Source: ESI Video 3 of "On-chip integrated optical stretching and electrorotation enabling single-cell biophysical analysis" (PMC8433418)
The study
The authors built a microfluidic chip with two opposing optical fibres and four 3D electrodes. The fibres' 980 nm laser beams trap and stretch one suspended cell; the electrodes rotate it. Mechanical and electrical properties are measured on the same cell.

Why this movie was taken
It illustrates the step-stress test. Living human A549 (left, red) and MCF7 (right, blue) cells, both cancer lines, are in low-conductivity sucrose buffer. Images are transmitted light, without fluorescence; a filter blocks laser glare. Each half has a main view, two enlarged reference views labelled 200 mW (trapping power) and 800 mW (stretching power), and a plot of deformation (%) against time (s). Deformation is the change in diameter along the beam axis (red arrows) divided by the original diameter. In the text, high power is held for 5 s, then lowered. Camera rate was 30 Hz; movie playback speed is not stated. The first frame already shows a drawn curve, so the sequence may repeat. Scale bars 10 µm, drawn at different lengths in the two halves.

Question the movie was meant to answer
How does the shape of each cell change over time when laser power is stepped up and then down?

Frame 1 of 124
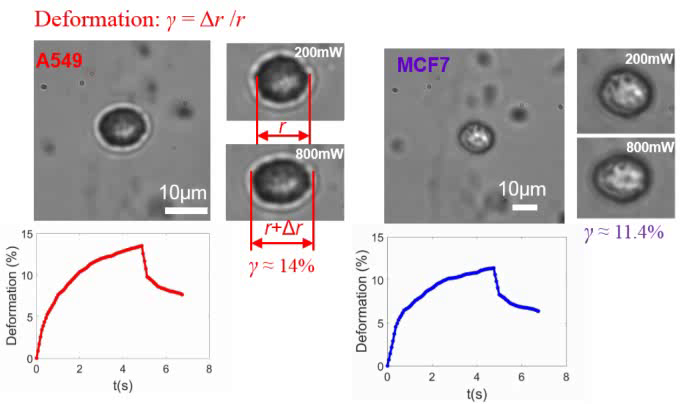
Two living epithelial cancer cells, an A549 and an MCF7, float detached from any substrate, each held between two opposing laser beams. Without adhesions or stress fibres, a rounded cell's shape is probably governed mainly by its actomyosin cortex under the membrane, with keratin filaments, crowded cytoplasm and the nucleus adding resistance. Because the cell has a higher refractive index than the sucrose buffer, light gains momentum on entering it and gives it up on leaving, so the surface is pulled outward at both ends of the beam axis. At 200 mW this mostly holds the cell; the step to 800 mW should stretch it. The test asks how much each cell yields at once, how much it creeps as its crosslinked network rearranges and fluid redistributes, and how much it recovers. Heating by 980 nm light, which water absorbs, could also soften the cells.

Both cells are intact, with smooth outlines and no blebs, and look slightly longer along the beam axis. The curves already show a full cycle: fast extension, slowing creep to about 13.5% (A549) and 11.4% (MCF7) near 5 s, a sharp partial recoil, then slow relaxation to roughly 8% and 6%. That is viscoelastic behaviour with incomplete recovery by 7 s. Since this curve may be left over from a previous loop, this frame alone cannot fix the cells' current load.

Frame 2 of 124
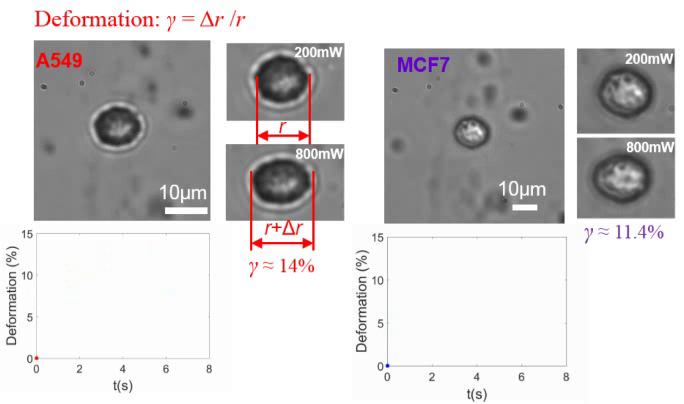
Both cells are now at the reference state of the test, held at what should be the 200 mW trapping power before the stretching step, and each plot carries a single point at 0 s and 0%. The cells did not recover between these frames: the record restarts here. The first frame therefore most likely showed the end of a cycle, with the curves still reporting a residual 6–8% stretch, which settles the load left open earlier.

The A549 outline fits this only in part, being about 2% rounder than before. The MCF7 outline is no rounder, so its residual stretch is not visible in its shape. Neither is a perfect circle, so zero deformation means zero relative to the trapped shape, in which cortical tension and cytoplasmic elasticity probably already balance a weak optical pull. Both cells sit 1–2 µm along the beam axis from their end-of-cycle positions, perhaps because the two beams push unequally at high power. MCF7 is also displaced by about 2 µm across the axis, which unequal beams alone would not explain, so its trap was not the same at the end of the cycle as at the start. Outlines are smooth and unblebbed, with no sign of cortical rupture.

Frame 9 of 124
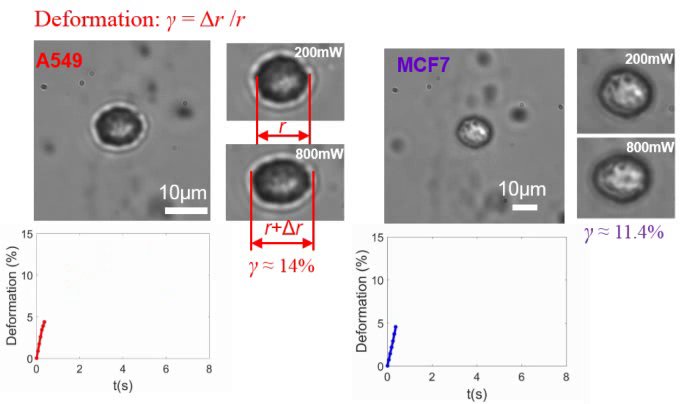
Both cells have begun to yield to the high-power stretch, with the curves reaching about 4.4% (A549) and 4.6% (MCF7) in under 0.4 s, roughly a third or more of their eventual maximum. This is too fast for much cortical remodelling, so it is probably passive: the actin cortex and keratin network strain while viscous cytoplasm is displaced. The outlines themselves change far less: each lengthens by only about 1%, and MCF7 has not measurably narrowed across the axis. The size of the plotted strain is therefore not confirmed by the visible cell shape.

Neither cell jumps elastically at once. On the curves, A549 starts a little faster, then slows to about half its initial rate, while MCF7 climbs almost steadily and edges ahead. Viscous drag inside the cell could spread the response like this, but a gradual laser ramp or smoothing of the data could too, so the small lead says little about stiffness.

The MCF7 cell also shifts bodily by about 1 µm along the beam axis, and A549 shifts less in the same direction, supporting the idea that the beams push unequally. Outlines stay smooth and unblebbed.

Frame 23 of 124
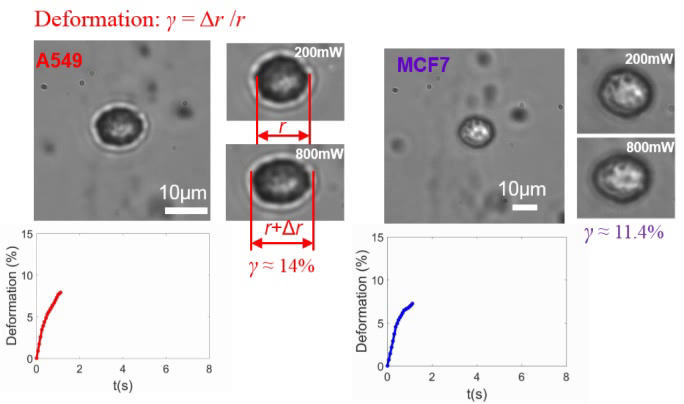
Both cells are passing from rapid yielding into slower creep. By about 1.1 s A549 has reached roughly 8.0% and MCF7 7.3%, already more than half of each cell's eventual maximum. The easily strained part of each cell has probably been taken up, so further lengthening depends increasingly on crosslinked actin and keratin slipping and cytoplasm flowing. Actin crosslinkers such as α-actinin can unbind within about a second in other systems, so some remodelling is now plausible, though laser warming could also soften the cells.

MCF7 slows sharply near 0.75 s, at about 6.5%, then creeps at roughly 2% per second. A549 continues at about twice that rate and overtakes it near 0.8–0.9 s, so MCF7's early lead was transient. A549 may dissipate load more readily, but unequal optical force on each cell could do the same. MCF7 moves slightly farther along the beam axis, and its changing internal texture probably reflects slight rotation or refocusing. Both outlines remain smooth and unblebbed.

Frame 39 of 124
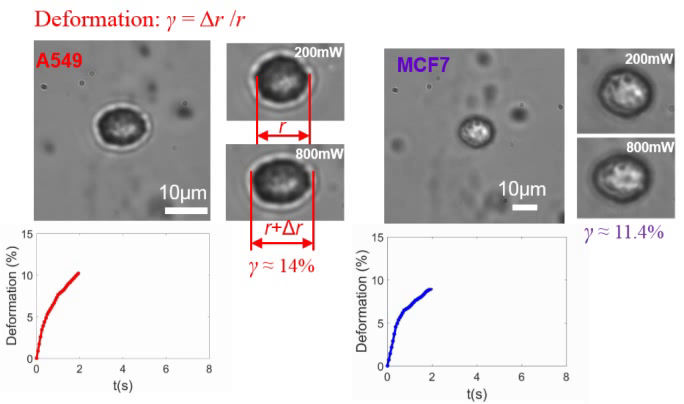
Both cells are creeping under sustained load: between about 1.1 and 1.95 s, A549 lengthens from 8.0% to roughly 10.3% and MCF7 from 7.3% to 8.9%. A549 now has its own slowdown, near 1.0 s and 7.7%, and then extends at about 2.7% per second against nearly 2% for MCF7, so its earlier twofold rate advantage has shrunk. The elastic network probably now carries much of the load, while crosslinker turnover and cytoplasmic flow set the pace.

Both cells have reached just over three-quarters of their own maximum. They therefore now differ more in how far they stretch than in when, which could reflect a softer A549 or simply greater optical stress from differences in size or refractive index. Neither recoils, so there is no sign of myosin contraction overcoming the stretch. MCF7 flattens slightly at the end, too briefly to call a plateau. A549 drifts slightly along the beam axis, and both outlines remain unblebbed.

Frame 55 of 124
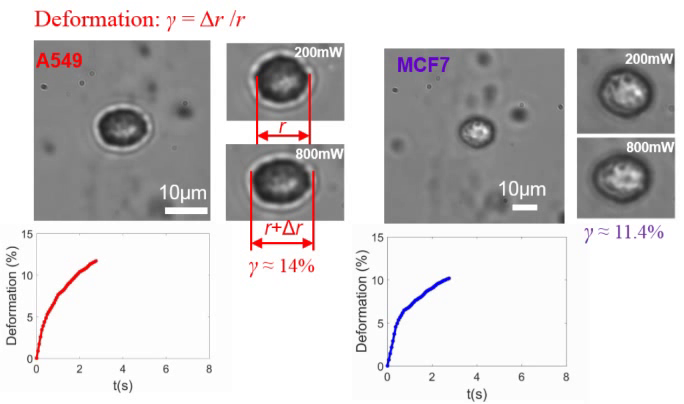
On the curves, both cells keep creeping, but ever more slowly, as load probably passes from the viscous, rearranging parts of the cytoplasm and cortex to elastic elements that resist further stretch. By about 2.75 s A549 has reached roughly 11.7% and MCF7 10.2%, close to nine-tenths of each cell's eventual maximum. Their rates have fallen to about 1.9% and 1.5% per second, so the gap between them, about 1.5 percentage points, was mostly set earlier. MCF7's brief flattening near 1.95 s was not a plateau, since it resumed lengthening.

The cell outlines now change clearly, though less than the curves. A549 is about 6% longer than at the start and 2.5% narrower, the pairing expected if volume is conserved. MCF7 has narrowed from about 1% to 2% across the axis but is only about 1% longer.

The steady deceleration argues against runaway softening, whether from laser heating or cytoskeletal breakdown. A uniform softening present from early in the step remains possible, because in similar traps the temperature settles within a fraction of a second (PMC6189960). MCF7's internal texture shifts again, consistent with slight rotation, refocusing or moving organelles. Neither cell recoils or blebs, so active contraction or cortical detachment is still not evident.

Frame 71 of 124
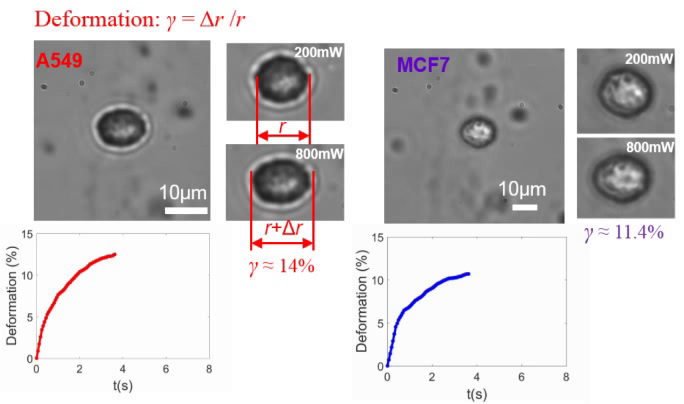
Both curves settle into very slow creep, with most of the stretch now probably borne by elastic resistance in the cortex and intermediate filaments. From about 2.75 to 3.65 s, A549 rises only from 11.7% to roughly 12.5% and MCF7 from 10.2% to 10.7%, average rates of about 0.8% and 0.7% per second, around half or less of those of the preceding interval. MCF7 nearly stalls around 3 s before edging upward. This unevenness is small enough to be measurement noise, so it need not mean that individual crosslinks are giving way.

The outlines are closer to a standstill than the curves. A549 stays about 6% longer than at the start throughout, a plateau in its visible length, while MCF7 narrows a little more, to about 3%, and gains hardly any length. The curves still climb, as expected if a small viscous component, perhaps crosslinker turnover, keeps flowing beneath the strained network, but A549's outline does not show that flow. Neither cell blebs or recoils, so nothing yet suggests active contraction or lowered laser power.

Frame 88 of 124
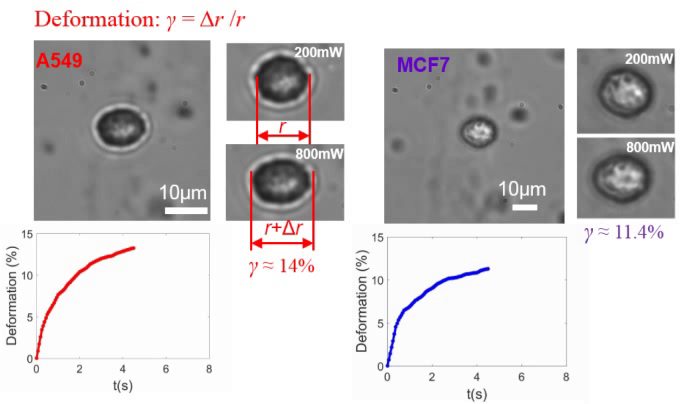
The curves report both cells still yielding slowly under load: between about 3.65 and 4.5 s, A549 rises from 12.5% to roughly 13.3% and MCF7 from 10.7% to 11.3%. The average rates, about 0.8% and 0.8% per second, are close to those of the preceding interval, but within the interval they scatter from about 0.5% to 0.9%, so a true end to the slowing cannot be claimed. A persistent viscous component, such as crosslinks in the actin cortex releasing and rebinding, would sustain such creep, and so could slow softening by the laser.

The A549 outline does something different: it shortens gently, from about 6% to 5% above its starting length, and widens slightly while its curve still climbs. This gradual rounding could be early relaxation, active tension, or a view that is not in step with the plot. MCF7 agrees better with its curve, holding its narrowing near 3% with a slight gain in length. For cells this size, the plotted gain is only about 0.1 µm, so small steps in MCF7's climb may be measurement noise. Neither cell blebs or recoils sharply.

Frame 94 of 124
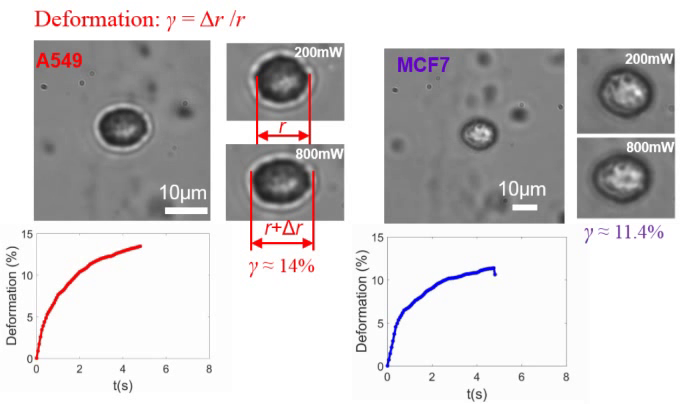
The MCF7 cell has begun to recoil on its curve, probably because its laser power has just been lowered and the elastic tension stored in its cortex and intermediate filaments is pulling it back toward a rounder shape. It creeps to about 11.4%, then near 4.8 s drops to roughly 10.6% within a few hundredths of a second. That is at least as fast as its initial extension and too abrupt for a myosin-driven contraction, so a passive response fits better. The drop rests on the last point or two, but the cell itself gives independent evidence of a change in the trap: at the same moment it jumps by nearly 1 µm across the beam axis, after holding its lateral position all through the stretch. Its outline has barely begun to round up.

A549's curve is still creeping, from 13.3% to about 13.5%, so its laser is probably still on full. Its outline again disagrees, having eased from about 5% to 4% above its starting length, and the cell shifts about half a micrometre along the axis. Because the two cells were apparently recorded separately, MCF7's earlier recoil most likely reflects when its laser was switched, not a quicker cell. Neither cell blebs.

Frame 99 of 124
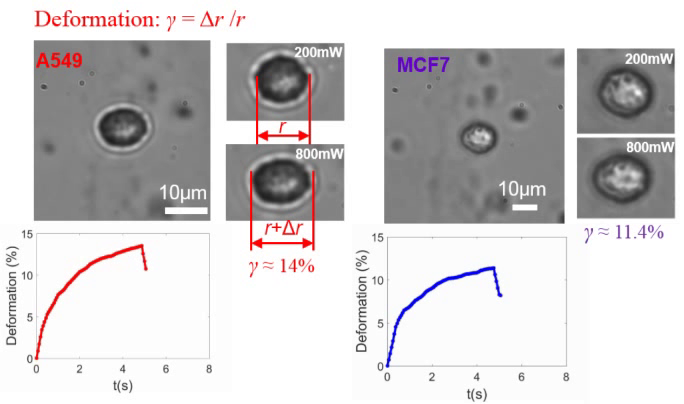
Both curves are now recoiling, so A549's laser power has probably also been lowered, about 0.1 s after MCF7's on the plotted time axis. A549 falls from about 13.5% to 10.8% in under 0.2 s, while MCF7 continues to about 8.3% and then almost stops near 8.2%. With less optical pull, strained cortical actin and keratin probably spring back, but only the elastically stored part returns quickly.

The visible outlines do not snap back. A549 stays about 4% longer than at the start across its plotted drop, although a recoil of that size should be easy to see. MCF7 regains about one percentage point of width, so its rounding is only beginning. The sharp elastic recoil therefore rests on the curves, which may not be in step with the A549 view.

Both plotted drops proceed in nearly equal steps, whereas a simple viscous recoil should slow continuously. Averaging across neighbouring points, or a laser ramp, could produce this. It also strengthens my earlier doubt about the straight initial rise.

MCF7 completes its jump across the beam axis, a total of about 2.3 µm in roughly 0.2 s, perhaps because the weaker trap lets it settle elsewhere. Neither cell blebs.

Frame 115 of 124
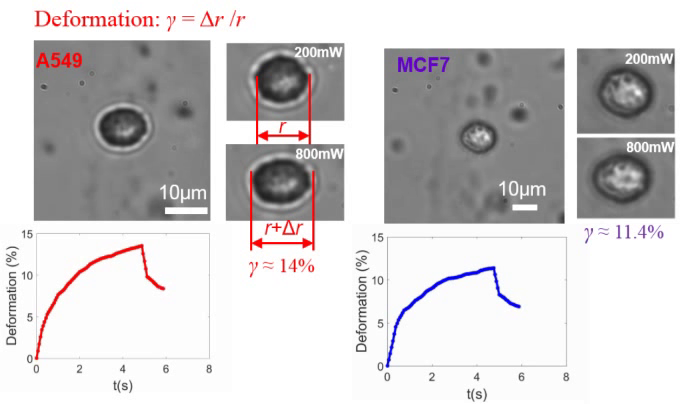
Both cells have moved into slow, decelerating recovery, with the remaining stored tension probably working against viscous cytoplasm and a rearranged cortex. A549's sharp plotted drop ends near 9.8% and it then eases to about 8.4% by 5.9 s. MCF7 goes from roughly 8.2% to 6.9%, so its apparent stop in the last note was only the bend between the two phases. On the curves each cell loses about 27% of its peak stretch in the fast phase and nearly 40% by now.

The outlines tell a less similar story. MCF7 has regained almost all the width it lost, so its shape is nearly back to where it began. A549 rounds up more slowly and is still about 3% longer than at the start, half of its greatest visible stretch. The matching plotted fractions are therefore weak evidence that the two cells dissipate load alike.

The curves also recover less than they gained on loading: about 5.1 and 4.5 points in 1 s, against over 7. Lasting cytoskeletal rearrangement could cause this, but so could power still above 200 mW, or cooling: in other cells compliance rises steeply with temperature (PMC3982451), so a cell cooled by the power drop would be stiffer and recoil less. Neither cell blebs.

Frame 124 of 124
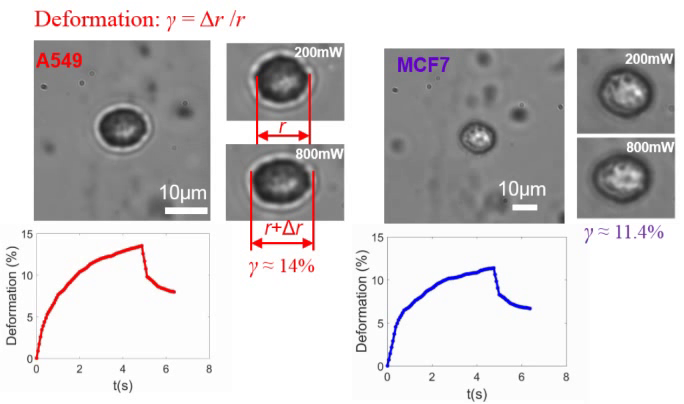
Both cells end the record with recovery fading on their curves: elastic tension probably has little left to give against slow cytoplasmic flow and a cortex that rearranged during the hold. From about 5.9 to 6.4 s, A549 eases only from 8.4% to roughly 8.0% and MCF7 from 6.9% to 6.7%, half or less of the rates just after the sharp recoil. Each has regained about 41% of its plotted peak.

By outline, recovery has gone further. MCF7's proportions are indistinguishable from those at 0 s, and A549 is about 2.6% longer than at the start, having given back more than half of its visible stretch and still rounding. Incomplete recovery is thus visible in A549 but, for MCF7, is reported only by the plot.

If creep had simply continued and unloading mirrored loading at constant temperature, I would expect plotted residuals of roughly 5.5–6.5% and 4–4.5%. The excess could mean lasting cytoskeletal rearrangement, power that stayed above 200 mW, or cells stiffened by cooling. About 1.5 s of recovery after a nearly 5 s hold cannot show that any change is permanent.

MCF7's internal texture shifts again, while neither cell blebs. One cell per line cannot rank the lines' stiffness.

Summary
Two detached cancer cells, an A549 and an MCF7, behave as viscoelastic bodies: light pulls their surfaces outward along the beam axis, probably mainly against actomyosin cortex, keratin and cytoplasm. From the restart at 0 s, both curves rise quickly, passing 4% within 0.4 s and reaching about 7.9% (A549) and 7.2% (MCF7) by 1.1 s. They then creep more slowly, probably as crosslinks slip and cytoplasm flows, without a true plateau. A549 peaks near 13.5% at about 4.9 s and MCF7 near 11.4% at about 4.8 s. When the power presumably drops, each loses about 27% of its plotted peak within 0.3 s, as expected of stored elastic tension, then relaxes slowly to 8.0% and 6.7% at 6.4 s. The opening frame, probably the end of the same looped cycle, extends this to about 7.7% and 6.4% near 6.75 s.

The visible outlines respond more weakly. A549 lengthens by at most about 6% and narrows by 2.5%, begins to round up before its plotted recoil, and ends 2.6% longer than at the start. MCF7 lengthens by about 1–2%, narrows by about 3%, and regains its starting proportions by the end. Neither cell blebs. A passive response is sufficient, though laser warming may have softened both.

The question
The curves say that both cells extend rapidly, creep at a falling rate, recoil sharply and recover only partly. Frames 9 and 23 show fast yielding, 39–88 creep, 94 and 99 recoil, and 115 and 124 slow recovery; frame 1 shows the whole curve. The cell images support stretching and rounding in direction, but not the plotted size, not the sharp recoil, and for MCF7 not the incomplete recovery. The answer is therefore clear for the plotted deformation and only partial for the cells as seen. Laser power is not shown over time, so its switching is inferred; the best independent sign is MCF7's 2.3 µm jump across the beam axis as its curve drops. Final recovery is not answered because the record ends early. One cell per line cannot show that A549 is generally softer.

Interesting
First, plotted and visible strain differ about twofold in A549 and more in MCF7. A companion movie of what appear to be the same cells at 800 mW agrees with the outlines: A549 lengthens about 7% and narrows 5%, MCF7 mainly narrows, by about 6%. The published deformation may use another edge definition, or views out of step with the plot. Confidence that they differ is high, in the cause low. Retrace both axes in the raw recordings with power logged.

Second, plotted recovery is weaker than unloading that mirrored loading would predict (residuals of roughly 5.5–6.5% and 4–4.5%). This could mean lasting cytoskeletal rearrangement, but temperature follows power within a fraction of a second in similar traps (PMC6189960), and warm cells are much more compliant (PMC3982451), so cooling could also blunt the recoil. Confidence is low. Hold temperature constant, vary hold time, follow recovery for a minute, and disrupt actin or deplete keratins.

Third, the cells differ in stretch, which could reflect compliance or optical stress. Size cannot be read from the two scale bars, which disagree although shared background specks suggest nearly equal magnification; in the companion movie A549 is the larger cell, about 16 against 13 µm. Test many cells, calculating stress from size and refractive index.

